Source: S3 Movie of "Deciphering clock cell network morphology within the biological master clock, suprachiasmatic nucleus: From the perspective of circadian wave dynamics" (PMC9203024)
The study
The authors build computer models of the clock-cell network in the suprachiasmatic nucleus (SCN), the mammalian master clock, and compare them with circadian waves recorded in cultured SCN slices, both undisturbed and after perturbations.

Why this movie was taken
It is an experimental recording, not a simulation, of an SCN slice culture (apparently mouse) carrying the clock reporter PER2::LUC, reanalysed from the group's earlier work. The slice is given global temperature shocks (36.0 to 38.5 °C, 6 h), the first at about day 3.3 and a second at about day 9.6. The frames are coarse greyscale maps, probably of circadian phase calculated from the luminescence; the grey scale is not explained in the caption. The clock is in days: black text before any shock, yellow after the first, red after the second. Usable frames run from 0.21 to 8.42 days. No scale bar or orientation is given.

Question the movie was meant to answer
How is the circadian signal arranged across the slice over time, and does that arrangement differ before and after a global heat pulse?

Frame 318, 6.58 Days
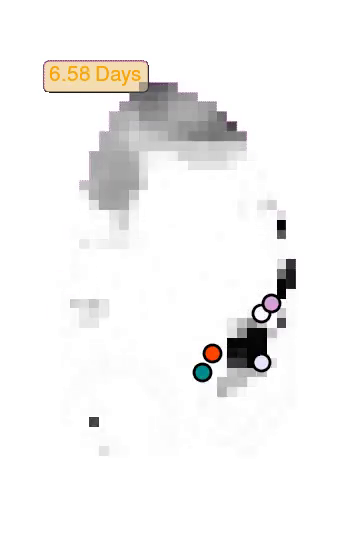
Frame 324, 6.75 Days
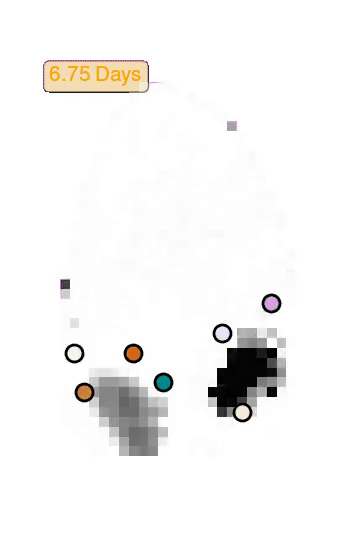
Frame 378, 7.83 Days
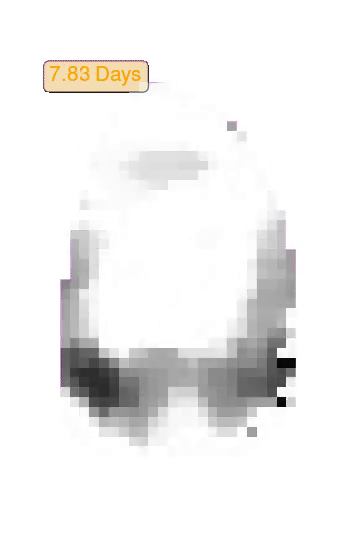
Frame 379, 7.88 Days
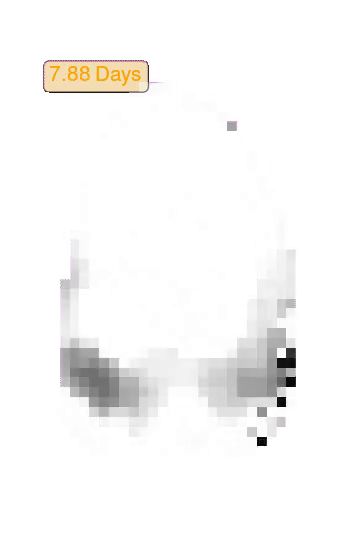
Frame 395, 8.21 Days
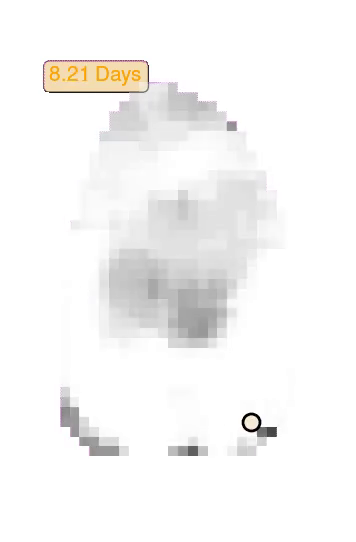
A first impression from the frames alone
The far-end rim may have rejoined the core one whole cycle apart, with flank tissue caught in the twist. Seen: at 7.00 to 7.25 d timing alternates in nested layers, with core dark, flanks pale and outermost rim dark. By 7.71 d core and rim recover together while the flanks between them stay dark. The dark state also seems to move from core side or flank to outer rim around 4.67 to 5.33 d, 5.83 to 6.29 d and 7.00 to 7.25 d. Inference: phase may wind through nearly a full cycle from core to rim, so a matching rim need not be in the same cycle. The flanks' two falls only 15 to 16 h apart would be this twist unwinding, not a clock running that fast. This would explain why rim matches core before the nearer flanks do, which a front spreading from the core does not explain.

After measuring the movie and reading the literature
Clock slice resynchronises one whole cycle apart
In one brain-clock slice that a heat pulse had split into out-of-step regions, the regions were back in step by day 8, but two flank patches and the bottom-right rim had by then shown one more daily cycle than the core, the rim gaining it about two days before the flanks.

The movie shows a cultured master-clock slice put out of step by a 6 h heat pulse at day 3.3 and back in unison by about day 8. Near day 7 the far end was layered: core dark, flanks pale, rim dark. The first reader suspected that rim and core agreed while being a whole cycle apart.

Two tests cannot be made here: whether the flanks' light output collapsed during their short cycle (the display clips and carries no amplitude), and whether another slice does the same. What follows concerns displayed phase in one slice.

I timed every light-dark change in each map cell. Relative to the core, 17 of 20 left-flank cells, 24 of 30 right-flank cells and 14 of 17 bottom-right-rim cells gained exactly one cycle; 0 of 72 core cells did. The same count found 0 of 294 cells changing before the pulse and 1-2 of 294 after recovery, although a second heat pulse fell in that interval. The +1 majority holds in nine settings of the counting rule, sometimes narrowly (16 of 30 right-flank cells in the worst). The bottom-left rim fails: 0 to 13 of 15 cells, by setting.

The bottom-right rim gained its cycle at about day 4.6 and so matched the core on days 6-7 from one cycle ahead. The flanks between them gained theirs at days 7.3-7.5, by one short cycle: 15.5 h in 20 of 20 left cells, 17 h in 24 of 30 right cells. Their next intervals were normal, so this is not a fast clock, and a front spreading from the core does not predict it.

The 'twist' is only partly right. The right flank held a smooth full cycle, but running outward as a delay, opposite to the rim's extra count. The left flank was a half-cycle island with an abrupt edge. Nothing was undone: the flanks moved forward into the rim's cycle.

Cause is inferred. The authors' singularity dots lie on 73 of 195 border cells against 16 of 124 others, consistent with defects running along the borders. But only 3 of 50 flank cells met a dot at the time, so the flanks moved as blocks.

The source tracks singularities; its Figs 1, 3, 5, 6 and S1 Text do not show this experiment, and S2 Fig could not be opened. The group's 2016 paper describes phase bubbles in apparently this slice vanishing on days 7-8. What remains new is the count by region. It is a known kind of event, seen once; the original traces would settle it.

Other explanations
1. Low-amplitude phase slip in the flanks (calculated phase jumps as light output collapses). For: fast advance, noisy neighbouring cells. Against: 20 of 20 and 24 of 30 cells show the double fall. Untested, since no amplitude is shown. It would keep the step in the map but weaken it as a biological cycle. 0.4, overlaps with the best explanation.
2. Edge noise or counting error. For: bottom-left rim 0-13 of 15, right rim +2 in 15 of 29, 19 cells at -1. Against: controls 0 of 294 and 1-2 of 294; flanks and bottom-right rim keep a +1 majority in all nine settings. 0.07 for the named regions; about 0.6 for the bottom-left rim.
3. Direct heat effect counted as a cycle. For: the tip's extra fall includes a 4-5 h dark dip at the pulse. Against for the far end: its short cycles are at 4.4-5.1 d and 6.8-7.5 d. 0.05.
4. Front spreading outward from the core. Against: bottom-right rim matches the core before the nearer flanks, and flanks end a cycle ahead. 0.05.
5. Sustained fast flank clock. Against: next intervals 22 h (20 of 20 left) and 24 h (30 right cells). 0.03.

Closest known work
PMC4759822 (Jeong 2016, Sci Rep; opened; text and legends, figure images not seen). Apparently the same slice: oval wave converging to the middle, pulse, out-of-phase 'phase bubbles', abrupt loss on days 7-8, second pulse between days 9 and 10 (identity is my inference). Same: islands, collapse timing, antiphase local luminescence traces inside and outside a bubble (Fig 3e). Left as new: the count by region, showing that the bubbles ended a cycle ahead of the core, and that the bottom-right rim did so earlier. Its Fig 3d space-time plot may show a dislocation without comment.
PMC9203024 (source, opened): counts singularities, not cycles.
PMC3510091 (search abstract only): SCN explants recover from drug-induced desynchrony in waves; abstract does not mention cycle number.
That phase defects allow whole-cycle slips is general oscillator theory (established knowledge, not checked here).

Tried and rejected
Unfiltered fall counts gave up to 12 falls at the rim: noise. Unwrapping in space down columns gave windings that depend on the path and in places oppose the time count (0 for midline-right columns, -0.9 for right-flank columns, while time gives +1), so it was not used as a count. 'Defects sweep the flanks and so add a cycle' was dropped: 3 of 50 flank cells met a dot at the relevant time. My own defect map as proof of mechanism was dropped as near-circular. The tip's extra cycle is not used, as part of it lies within the pulse. Right-edge and bottom-left rim counts are not relied on. S1 and S4 do not test the step.

